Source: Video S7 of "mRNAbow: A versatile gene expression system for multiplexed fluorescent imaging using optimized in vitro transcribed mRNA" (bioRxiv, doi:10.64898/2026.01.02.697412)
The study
The authors make in vitro transcribed mRNAs with different caps and modified bases, deliver them to cultured cells, tissue slices and embryos, and test how well they express fluorescent markers and sensors.

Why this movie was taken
It is part of the tests of a calcium sensor delivered as mRNA, here in brain tissue rather than in dissociated cells. A rat brain slice was transfected with 2 µg of mRNA encoding GCaMP8s (green, brighter when calcium rises), with m5C-modified bases and a CleanCap M6 cap. No stimulus is described. The text calls the slices acute; the methods describe 300 µm coronal slices from postnatal day 4-6 rats, cultured at least 7 days and imaged about 16 h after transfection. The brain region and the types of labelled cells are not stated. Single panel, 300 frames, about 2.5 s apart; the printed clock runs from 0 to 753.48 s (about 12.5 min). Scale bar 100 µm.

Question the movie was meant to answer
Does GCaMP8s fluorescence in the slice change over time without stimulation, and if so, in which cells and with what timing?

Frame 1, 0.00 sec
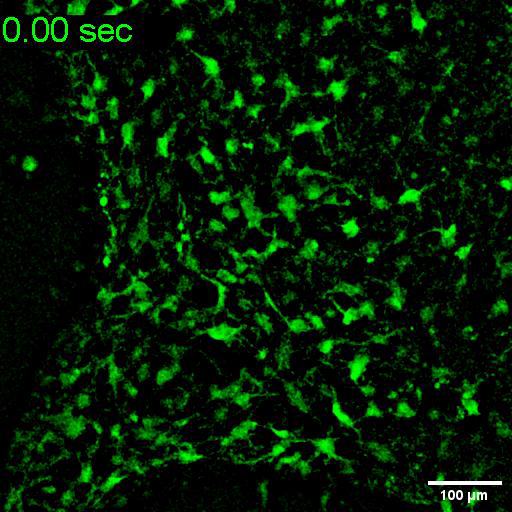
Cells in this rat brain slice have translated the delivered mRNA into GCaMP8s: well over a hundred cell bodies and many of their processes fluoresce. mRNA works in the cytoplasm without entering the nucleus, so non-dividing neurons and glia can both express it. When calcium rises, the sensor's calmodulin grips its partner peptide and brightens the attached fluorescent protein.

In other brain tissue, neurons raise calcium mainly through voltage-gated channels and glutamate receptors during firing, while astrocytes release it from internal stores over seconds to tens of seconds. Without a stimulus, the recording asks whether either kind of activity arises spontaneously. At 2.5 s per frame, single spikes would be missed or blurred, but slow glial rises or prolonged bursts should register.

The labelled cells are mixed in shape. Many have compact, irregular bodies 15-30 µm across with short, branching processes, probably including astrocytes; a few extend a long, tapered process and could be neurons, though shape alone cannot settle this. Near the tissue margin, some processes are beaded, which may mean local swelling or injury.

Brightness already differs widely between cells, but one frame cannot separate high calcium from high sensor content or depth in the slice. This is therefore a baseline, and only change within a cell will report calcium activity.

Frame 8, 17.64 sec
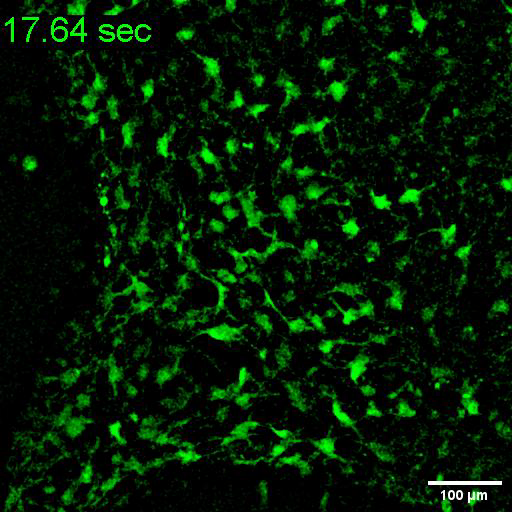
Individual cells in the slice are raising calcium without a stimulus, each on its own schedule. One compact cell, beside a steadily bright neighbour in the tissue interior, is dim until about 12.6 s, brightens by 15 s and stays bright at 17.6 s, with its soma and short processes now clear. A larger, star-shaped cell near the lower margin lights as a whole at about 10 s, is weaker at 12.6 s and is nearly back to its starting level by 15 s, while a cell at the left margin has dimmed within one frame of the start, probably the end of an earlier rise.

Some signals are confined to parts of cells. In a ring of processes in the lower centre, one limb flashes at about 5 s and has faded by the next frame, then the opposite limb lights at 17.6 s. Such local, unsynchronised transients resemble astrocyte activity driven by store release or local calcium entry, but neuronal, microglial or oligodendrocyte-lineage processes remain possible.

Most cells, including the brightest, hold steady, which argues against a focus shift. Their constant brightness may largely reflect sensor content.

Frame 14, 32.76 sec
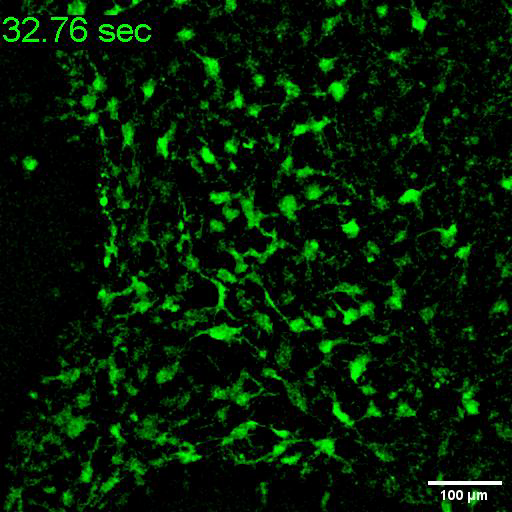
Calcium rises are ending as well as starting, so cells pass through discrete transients and then clear the ion. The interior cell that brightened at about 15 s declines gradually and has dimmed by about 25 s, an episode of roughly 10 s, while its neighbour stays bright. The upright limb of the lower-central ring is much briefer: it fades between 17.6 and 20.2 s, leaving some signal only at its lower end. A body among the beaded processes at the left margin flashes only at 20.2 s. GCaMP8s releases calcium in well under a second, so the 10 s episode probably reflects continued calcium entry or release, ended by pumping into the ER and out of the cell.

Other cells now take over: one left of centre rises at about 30 s, and a branched cell in the upper right, which had flashed in one part at 22.7 s and gone dim, reveals its soma and long process at 32.8 s. It can therefore signal twice within about 10 s. No wave links these sites, which suggests largely independent triggers. The range of durations suggests more than one cell type or calcium source, but neither is identified here.

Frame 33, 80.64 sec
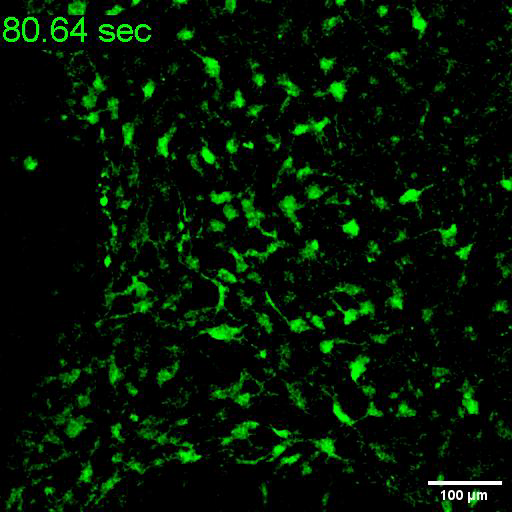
Brief, separate calcium episodes continue, and several cells that were active at the last time point return to a low level within a frame or two. The branched cell in the upper right is dim again by 35 s. The cell left of centre, bright at 30-33 s, is dim by 35 s and then lights again at 40 s, when GCaMP8s outlines a darker centre, probably its nucleus; by 43 s it has faded. It therefore makes two short rises about 10 s apart rather than one long one, so its calcium is cleared between them.

At 40 s the upright limb of the lower-central ring, last bright at 17.6 s, flares again and is dim by 43 s, while the body it joins barely changes. The same stretch of process can restart within about 23 s, which supports its own local release or entry, as astrocytes show elsewhere, without identifying the cell. The body among the beaded processes also flashes a second time, at 76 s.

The loss of faint processes by 80.6 s is not a synchronised calcium fall: cell-free background darkens too, suggesting a change in imaging or display.

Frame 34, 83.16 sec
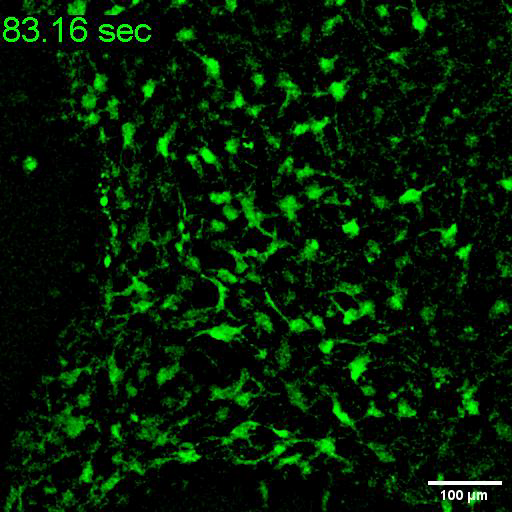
One new local calcium rise starts over these 2.5 s: the upper end of an elongated cell, beside a steadily bright neighbour in the upper part of the tissue, brightens sharply while the rest of that cell gains little. This is another signal held to one end of a cell, so release or entry there need not involve the whole cytoplasm.

Otherwise many faint processes and dim cell bodies reappear together, but the cell-free area outside the tissue brightens too, so imaging or display is the likely cause rather than a shared calcium rise. This supports the earlier reading of their disappearance: the cells had kept their fine branches and the GCaMP8s in them.

Brightly labelled cells, including the large spindle-shaped cell in the lower centre, hold nearly steady, as expected if their calcium is stable, whether low or lastingly high. One thin process near the left margin dims against the general brightening and could be clearing calcium locally. Weak signals in fine branches, where astrocytes in other preparations show much of their activity, could have been hidden just before this frame.

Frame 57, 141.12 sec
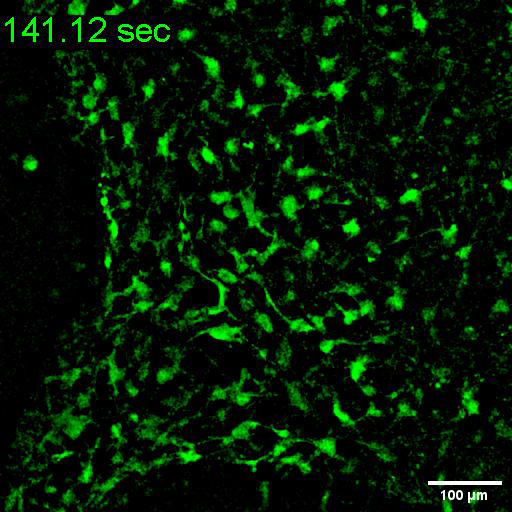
Single cells and parts of cells keep producing short calcium episodes, and some sites clearly repeat. The body among the beaded processes at the left margin, which flashed at 20 and 76 s, brightens again at about 103 s, is dim by the next frame, and is bright once more at 141 s. Its store or entry pathway can therefore recover within about 30-40 s, and a lasting calcium overload from injury looks less likely there.

The interior cell that had its 10 s episode at 15 s now has a second: its whole soma rises at about 118 s, peaks at 121 s and is back down by about 126 s. Such soma-wide rises of several seconds remain the exception. In the tissue centre, a long thin process swells in brightness along part of its length at about 111 s and has faded by 121 s. A small cell up and to its left then peaks at 121 s and is dim by 131 s. By 141 s a compact cell nearer the margin has lit up, as has the lower end of a curved process. These sites fire at different times while their neighbours stay steady, so a travelling wave or network burst is not evident. Local store release, as in astrocytes elsewhere, remains plausible, but cell type is still unproven.

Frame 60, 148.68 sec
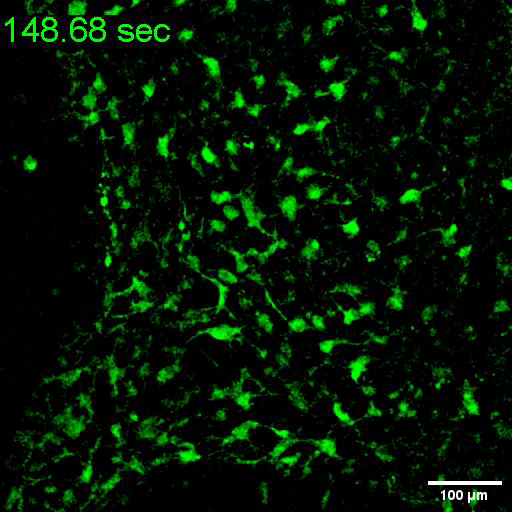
Several of the calcium rises seen at 141 s end within one frame. The compact cell near the margin and the lower end of the curved process are both dim by 143.6 s, while the rest of the process stays visible, so that rise was confined to one part of it. The body among the beaded processes is also down at 143.6 s, flashes again at 146.2 s and is low by 148.7 s; it can thus restart within about 5 s, and its store cannot have been emptied by the first rise. Such fast drops show that calcium can be cleared in under about 2.5 s, much faster than in the 10 s episodes, so its source in these sites may have shut off abruptly.

New brief signals replace them. At 143.6 s a thin process near the upper edge flashes, as does the upper tip of the process of an upright cell toward the left margin, and both have largely faded by 146.2 s. Their true peaks and durations fall below the sampling limit. Fast entry or brief store release could explain them; neither identifies the cell type. Fainter cells dim broadly, probably partly an imaging effect, while bright neighbours hold steady.

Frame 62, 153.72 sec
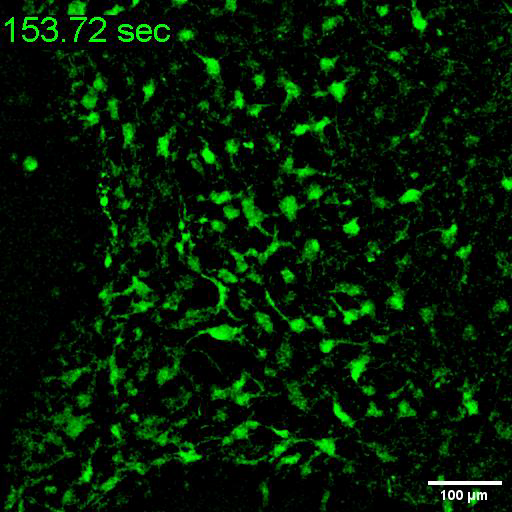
Calcium keeps rising in small, separate sites. In the lower-central ring, the short upright limb brightens sharply along its length at 151.2 s; by 153.7 s its upper part has faded and only the end next to the cell body is still bright, while the soma changes little. This is the limb that flared at 17.6 and 40 s, so one stretch of process restarts repeatedly, consistent with a branch having its own store release or entry sites. The shift along the limb could be spread toward the soma or a second release site, and stops short of the soma either way. A small body near the left margin also peaks at 151.2 s and then dims.

By 153.7 s a compact cell in the tissue centre, barely detectable one frame earlier, has become clear, and the end of a process on a branched cell at the left margin has brightened. These stand out from a general gain in faint signal, which the cell-free area shares and so is probably an imaging effect. Each rise begins within one 2.5 s step, too fast to separate neuronal entry from glial release, and no spread between cells is visible.

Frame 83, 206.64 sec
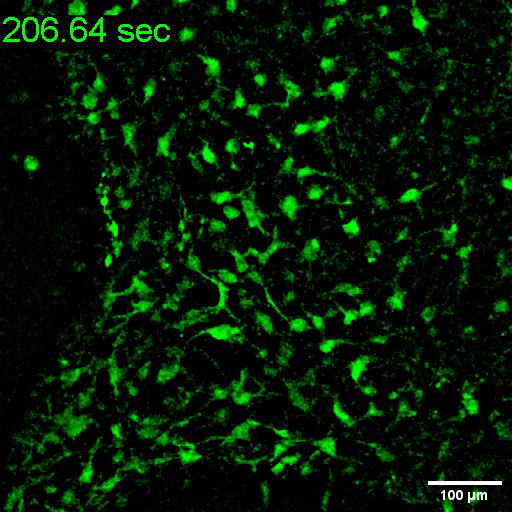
The slice remains spontaneously active, and the most complete rise of this interval is a whole-soma one: the star-shaped cell near the lower margin, active at 10 s, brightens again at about 179 s, weakens at 181 s and is back to its resting level by 184 s. Its quiet period of nearly three minutes contrasts with the process sites, which restart in seconds.

The body among the beaded processes at the left margin is weakly bright at 171 s and strongly at 206.6 s. Taken with 103, 141 and 146 s, its gaps run from 5 to about 38 s, so chance-triggered entry or release fits better than a store refilling on a fixed clock.

Elsewhere calcium clears and new episodes replace it. The compact central cell bright at 153.7 s is dim one frame later. The slanting limb of the lower-central ring, first seen at 5 s, lights at 161 s and has faded by 164 s. An elongated cell beside a steady neighbour flares at 171 s only, and a side process of a branched central cell does so at 181 s while its soma holds. Repeated confinement to single limbs fits compartmentalised, astrocyte-like signalling, though identity is unproven. No wave links these sites.

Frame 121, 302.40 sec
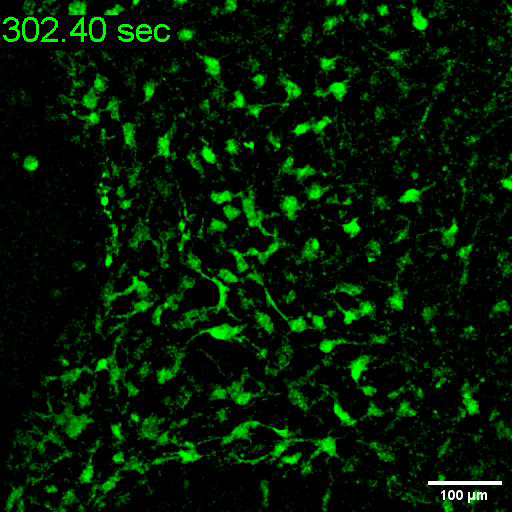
Calcium signalling stays local, and repeated activity at fixed sites is now its main feature. The body among the beaded processes, bright at 206.6 s, flashes again at 212, 219 and 227 s and then not until 287 s. Gaps of 5-8 s next to one of a minute rule out a regular 30-40 s rhythm at this site and fit irregular, chance-triggered release or entry.

In a group of lobed processes toward the left margin, one short segment brightens at about 222 s. A neighbouring segment and an adjoining process are bright by 239-242 s and then dim. That neighbouring segment is bright again at 302 s, about 63 s after its first rise, so its calcium source had recovered by then. The first two segments may belong to one cell that signals at different points, though outlines overlap.

The slanting limb of the lower-central ring, which lit at 5 and 161 s, flares at 254 s and is gone one frame later. A small body near the left margin brightens only at 302 s. The spindle-shaped cell and its bright neighbours hold steady, so no network-wide event is evident.

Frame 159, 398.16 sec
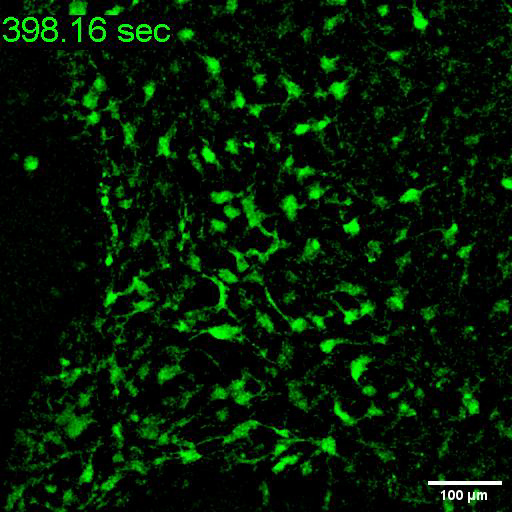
The slice still signals through brief, local calcium episodes with no network burst, and several of them come from sites already known to be active. The body among the beaded processes flashes at 348 s, about a minute after its last rise, and a second body just beyond it at 350 s; one does not fade into the other, so they are probably separate sources.

The small body and lobed segment bright at 302 s have cleared. A small body below the lobed group is bright at 317 s and is probably the one that lights again at 350-353 and 365 s, so it too restarts within seconds to tens of seconds. The soma of the upright cell nearby lights at 350 s and is down by about 355 s. Beside the spindle-shaped cell, a small patch flashes at 383 s, is dark in the next frame, and flashes at the same place at 398 s, with neighbouring parts of the same dim structure lighting in between. This is a cluster of closely spaced sources taking turns rather than one sustained rise. The root of a lobed process also brightens at 398 s.

Steady neighbours argue against shared triggering, probably leaving each cell's own release or entry; cell type remains unproven.

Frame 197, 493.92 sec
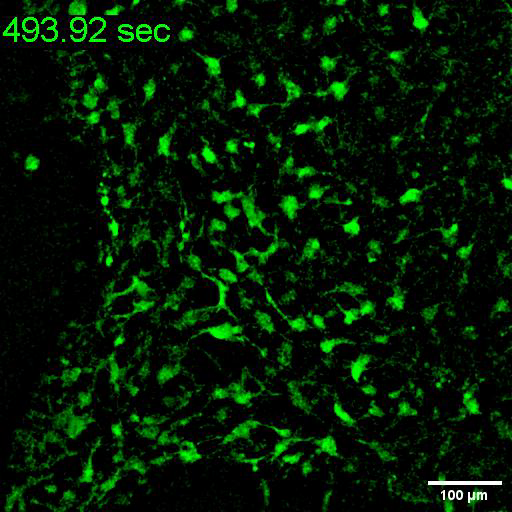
Local calcium episodes continue to turn on and off independently, and two whole somata take part. The interior cell with the 10 s episodes rises a third time at 408 s and is down by about 416 s, and the star-shaped cell near the lower margin lights for a third time at 456 s, weakening over about 7 s. Both return to rest, so their slow, soma-wide events recur at intervals of minutes.

The lobed process and the patch beside the spindle-shaped cell, bright at 398 s, have cleared. The slanting limb of the lower-central ring flares at 431 s and is gone one frame later, again a process segment that restarts its own store release or calcium entry. In an upright cell near the lower left margin, the soma alone flashes at 446 s; at 479 s its upper process lights while the soma stays low. If these parts belong to one cell, its two compartments signal separately. One end of an oval cell, or a small body touching it, lights only at 461 s. By 494 s the upper tip of the process below the lobed group is bright, as is the body among the beaded processes.

The spindle-shaped cell stays steady, and no spread links these sites. Astrocyte-like local signalling remains plausible, but unproven.

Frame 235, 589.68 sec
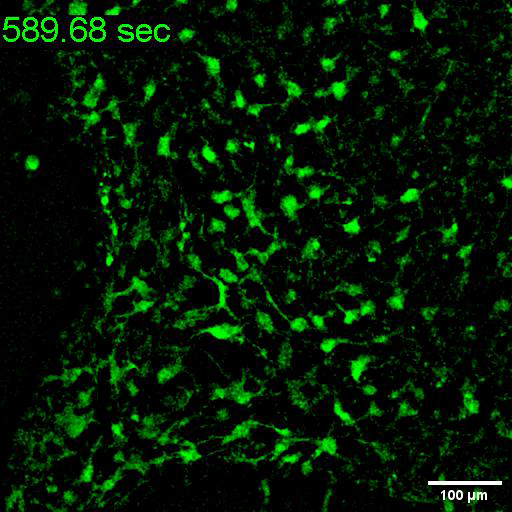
The slice continues to signal through brief calcium episodes that remain local, and many come from sites that have already fired. The process tip below the lobed group, bright at 494 s, has cleared by 496 s and flashes again at 512 and 519 s. A different small body nearby is bright only at 527 s, and the patch beside the spindle-shaped cell, active at 383 and 398 s, flashes at 542 s and is gone one frame later.

The upright cell now signals in several of its parts in turn. Its soma brightens at 572 s and is falling by 575 s; its upper tip flashes at 577 s, is dark at 580 s and flashes again at 587 s; and a short limb beside it lights at 590 s. Calcium spreading from soma to branch could produce the first step, but the tip had fired many times without the soma and is dark between its two flashes here, so separate release or entry sites are more likely. The side limb may also belong to an overlapping cell.

The spindle-shaped cell and most neighbours hold steady, so neither tissue-wide activation nor progressive calcium overload is evident. Repeated local release or entry remains likely, without identifying astrocytes.

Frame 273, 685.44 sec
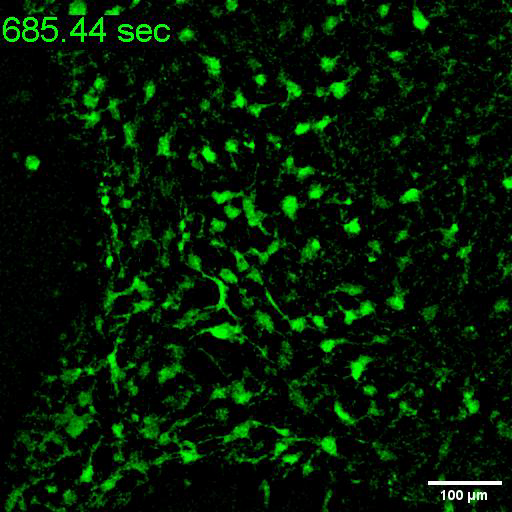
Calcium continues to rise in separate compartments, most clearly in the upright cell below the lobed group. The short limb that lit at 590 s has cleared by 592 s. The upper tip of its process flashes at 653 s while the soma stays comparatively unchanged, and is dim by the next frame. At 685 s the soma and adjoining process are bright together. If these parts belong to one cell, its calcium rises can stay in a branch or involve the soma, so no fixed route links them. Several release or entry sites would explain this better.

At 622 s the slanting limb of the lower-central ring flares and is gone within a few frames. It is the limb seen at 5, 161, 254 and 431 s, with further flashes in between, so its calcium source restarts throughout the recording at irregular gaps of seconds to about two minutes. The upper edge of the lobed cell is also bright at 622 s, and the body among the beaded processes at 638 s. The spindle-shaped cell holds steady, again without evidence of a shared burst. Astrocyte-like signalling fits, but identity remains unproven.

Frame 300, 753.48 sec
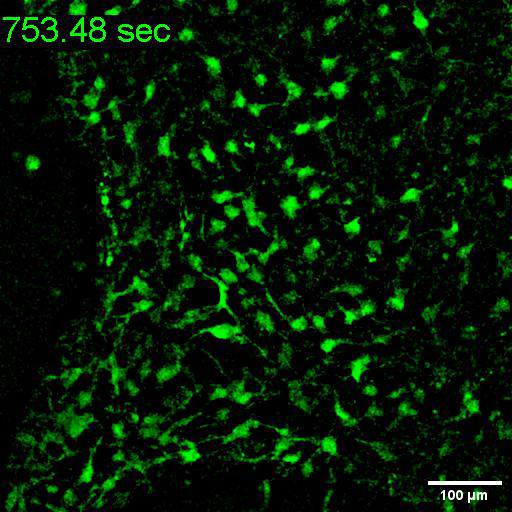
The upright cell below the lobed group makes one more rise: after the single-frame flash at 685 s its soma drops, brightens again over 690-696 s and is near rest by about 700 s. Clearance within some 5 s suggests that entry or release has stopped while pumps return calcium to stores or export it. Its process tip fires by itself at 701 and 728 s. The star-shaped cell near the lower margin lights as a whole at 688 s, weakens at 690 s and is near rest by 693 s, its fourth such rise. The outer end of the lobed process flashes only at 721 s, as it did at 300 s.

The spindle-shaped cell and most neighbours hold steady. Over 12.5 min GCaMP8s reports about a thousand local rises, nearly nine in ten lasting a single frame and typically about 11 µm across, with only a few soma-wide rises of 5-10 s. They recur at the same sites irregularly, without a wave or network burst, and become about half as frequent by the end; bleaching, modest here, or slow focus drift may explain part of that fall. Local store release or entry, as in astrocytes elsewhere, is plausible, but steady cells could be firing undetected at 2.5 s sampling, and cell types remain unproven.

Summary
Cells in the slice translate the delivered mRNA into GCaMP8s, which brightens as it binds calcium. Without a stimulus, scattered sites raise and clear calcium on their own schedules: about a thousand local rises in 12.5 min, nearly nine in ten lasting one 2.5 s frame and typically about 11 µm across. Most come from sites that fire again and again. In the lower-central ring one limb flares at 17.6, 40 and 151 s and the opposite limb at 5, 161, 254, 431 and 622 s, among others; the tip of an upright cell's process flashes more than 40 times; the body among the beaded processes fires about 24 times at gaps from 5 to 60 s. Slower, soma-wide rises of about 5-10 s are rare: an interior cell at 15, 118 and 408 s, a star-shaped cell near the lower margin at 10, 179, 456 and 688 s, and the upright cell at 690-696 s. Irregular gaps fit chance-triggered store release or calcium entry, followed by pumping. The spindle-shaped cell and other bright cells stay nearly constant; they may be quiet, sensor-rich or lastingly calcium-loaded, which this movie cannot separate. Shared dimming at 80.6 s and around 144-151 s reflects imaging, because cell-free background dims too.

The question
Yes, in part. GCaMP8s fluorescence changes without stimulation, in a scattered minority of cells and mostly in their processes, usually for one frame and occasionally for 5-10 s. The number of rises per frame varies as expected for independent events, and a rise does not make nearby sites more likely to fire over the next frames, so neither a network burst nor a wave is evident. Rises become about half as frequent from the first two minutes to the last two; fading of dim structures by about a tenth and slow drift may contribute. The pattern resembles astrocyte processes in hippocampal slice cultures, where spontaneous signals last about 2.7 s, recur at a few hundredths per second and persist in tetrodotoxin [PMC6726244]. Shape still cannot assign cell type: oligodendrocyte-lineage processes also show repeated local transients [PMC7438061], and neurons and microglia remain possible. At 2.5 s sampling, spikes could be missed, and there is no calcium-insensitive control.

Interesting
1. Single limbs and tips signal while their somata stay steady, and the same spot restarts within seconds to minutes. Branches may own their release or entry sites. Local repetition: confident; mechanism: moderate. Test: faster volumetric imaging, store depletion with thapsigargin, calcium-free medium, tetrodotoxin, and astrocyte, oligodendrocyte-lineage, neuron and microglia markers.

2. Activity concentrates toward the left and lower margins: the left half holds about three quarters of the rises but just over half of the labelled area, and rises per labelled area are several times denser near the cell-free zones than deep in the tissue. Cut-edge injury, released ATP or a local cell population could raise excitability there. Distribution: moderate to high confidence; cause: low. Test: apyrase or P2 receptor blockers, and cell-type markers mapped against edge distance.

3. The steady bright cells need not be healthy resting cells. In acute neonatal slices, injured neurons near the surface stay filled with bright GCaMP and do not join network activity [PMC11232372]; these slices may have been cultured for a week, so this may not apply. Low confidence. Test: propidium iodide staining, a depolarising stimulus, and a co-expressed calcium-insensitive protein.

